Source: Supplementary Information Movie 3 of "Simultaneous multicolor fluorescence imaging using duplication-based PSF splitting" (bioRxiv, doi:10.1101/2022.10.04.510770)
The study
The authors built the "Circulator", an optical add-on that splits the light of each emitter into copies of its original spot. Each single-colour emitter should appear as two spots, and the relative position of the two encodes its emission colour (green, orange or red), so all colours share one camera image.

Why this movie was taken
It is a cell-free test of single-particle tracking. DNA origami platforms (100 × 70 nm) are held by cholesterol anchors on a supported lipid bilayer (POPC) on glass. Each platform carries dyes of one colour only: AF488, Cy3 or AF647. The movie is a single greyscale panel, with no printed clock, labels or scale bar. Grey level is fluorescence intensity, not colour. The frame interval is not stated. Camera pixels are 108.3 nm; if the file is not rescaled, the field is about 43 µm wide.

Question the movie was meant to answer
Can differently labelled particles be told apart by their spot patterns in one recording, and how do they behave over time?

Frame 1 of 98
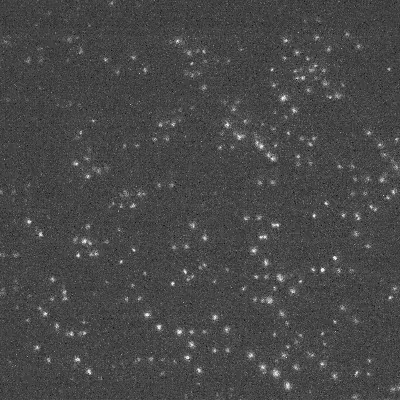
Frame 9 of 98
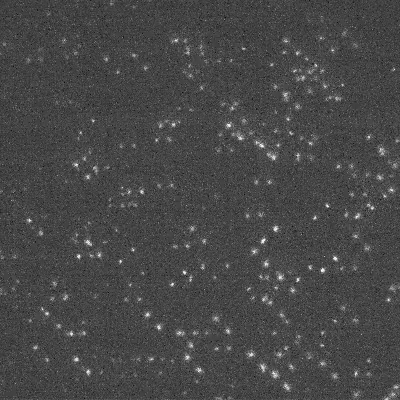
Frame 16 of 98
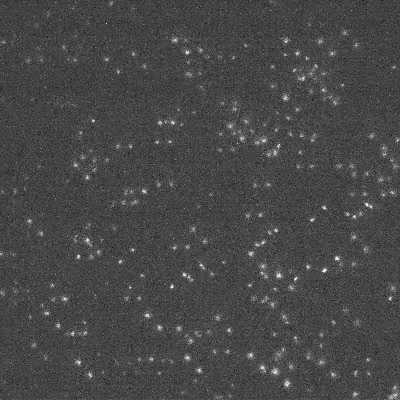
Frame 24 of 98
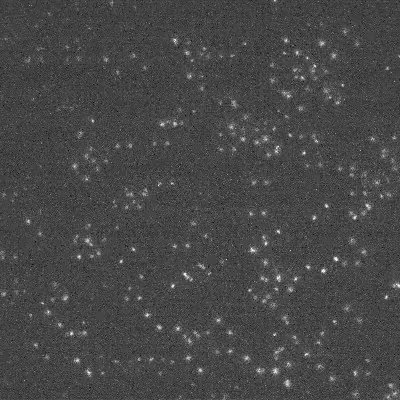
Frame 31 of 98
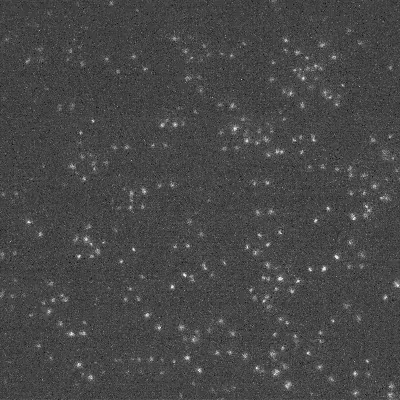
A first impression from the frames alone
One copy pattern fades about exponentially while the other two hardly change. Seen and measured in the notes: this pattern falls to about 80% by frame 24, two thirds by frame 41, half by frame 86 and 44% by frame 98, while the other two keep over 90%. Inference: these values lie near one exponential with a time constant of roughly 100-120 frames. That fits steady light-driven loss rather than a focus jump or a single event. The same pattern has the broadest spots, a weak hint of the longest wavelength, which would point to AF647 rather than AF488. If so, bleaching rate could act as a second colour label beside copy geometry. It could also bias tracking, because this class would drop below detection first. The background does not mention the fading.

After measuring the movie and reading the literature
Far-red-labelled DNA platforms lose half their light
In one recording of tiny DNA platforms carrying green, orange or far-red dyes, the far-red ones lose about half their light while the others lose little, most likely because that dye is bleached by the laser, although no control recording exists to prove the cause.

Three checks that would prove the cause cannot be made from these files: single-dye controls, a laser-power series and a dark-recovery test. What follows separates what is seen from what is inferred.

Seen. Each DNA origami platform carries one dye, coded by how two copies of its spot are arranged. Platforms with copies running from upper left to lower right fade; the others hardly do. A measure that needs no tracking shows it: autocorrelation at that copy vector drops to 0.20, about 0.45 in brightness, while the other two vectors stay near their start in the same frames. On isolated platforms, 28 of 30 of this class end below 0.8 of their starting light, against 5 of 29 and 5 of 21 in the others. Mean light left at frame 96 is 0.44, 0.97 and 0.88, and the time constant is 117 frames. Among the few truly stationary platforms 9 of 11 fall below 0.7, against 1 of 9 and 1 of 11.

The dye, which the reader could only guess, is given by Figure 1b: this pattern is red, hence AF647. Measured widths (red/green 1.27) agree with the authors' simulation values (1.31). Red spots do not broaden and both copies fall alike, so neither defocus nor one mirror arm explains it. No orange product is seen at red platforms.

Inferred. Light-driven loss of AF647 is the most likely cause, at about 85%. A falling 640 nm laser, at about 10%, is not excluded. I had taken the reproducible differences between red platforms as evidence against it, but non-fading green platforms differ just as reproducibly, and the wider spread in red is not significant. Position in the field does not predict the fraction left. Brighter red platforms do fade faster (rho -0.66), which mildly favours a dose or crowding effect. Permanent bleaching and dark states cannot be told apart.

If file frames are the 10 ms steps of Figure 4b, the time constant is about 1.2 s. Mobile platforms then give D of 0.35-0.49 square micrometres per second against the published 0.39-0.41, so this is reasonable.

The reader's extensions are weak. Fading as a colour label misplaces 7 of 50 others at the 0.7 cut and the idea is published. Red detections fall from 71 to 57, but long red tracks are not shorter.

The paper and its supplement do not report the fading. Bleaching of dye-labelled origami and cyanine-labelled DNA is known, and the order of dye stability can reverse. This is an ordinary effect, well measured, in one movie.

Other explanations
(1) 640 nm laser power, or its alignment, falling during the recording: about 10%. It predicts a similar fraction for every red platform. Red platforms do vary, but green ones vary too and the excess spread is not significant, so this is not excluded. The brightness dependence argues mildly against a plain ramp. (2) Focus or one optical arm drifting: about 2%; no broadening, both copies equal, other classes steady. (3) Reversible dark states or dye-dye quenching: about 15-20% as a contributor inside the main explanation; the residual of 22% allows it; untested. (4) Photoblueing of AF647 into the orange class: none detected on the 30 red platforms; orange-site signal 0.49, 0.95, 0.80, 0.90 (errors 1.0-1.7) while red falls from 52 to 26. Small yields are not excluded. (5) Crowding, selection or display scaling: cannot make one class fall in a tracking-free measure while two hold. (6) Loss of dye strands: about 3%; not tested.

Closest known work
PMC8295357 (opened) is nearest in sample: DNA origami tracked on supported bilayers, single Cy3B bleaching with a half-time of 12 s at 30 W/cm2 without scavenger; one dye, not three compared. PMC4588150 (opened): models bleaching of Cy5 and Cy3 DNA spots under repeated scans, including dependence on initial intensity; dry arrays, not AF647 in buffer. PMC9373304 (opened): uses different bleaching kinetics to separate two green dyes, so 'bleaching rate as a second label' is already published; image decomposition in cells, not particles. PMC2924373 (opened): Alexa 488 43 s against Cy5 157 s, the opposite order to this movie, so the ranking depends on conditions. PMC6271172 (seen in a check, not opened). Left as new: only the numbers for this sample, dye set and instrument.

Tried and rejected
Unfiltered tracking: neighbours made all classes seem to fall; replaced by isolated platforms. My earlier argument that reproducible platform differences exclude a laser ramp: withdrawn, because non-fading green platforms show the same and the robust spread test is not significant. Spatial light-dose model: no out-of-sample support. Photoblueing: none seen. Movie 4: inconclusive. Fading alone as colour label: at a 0.7 cut 27 of 30 red but also 7 of 50 others, AUC 0.91, weaker than copy geometry. Tracking bias: red detections fell from 71 to 57 while green went 74 to 73 and orange 65 to 63, but red tracks of at least 16 frames were not shorter (63.7 against 58.8 and 56.5 frames), which goes against the reader's bias idea.

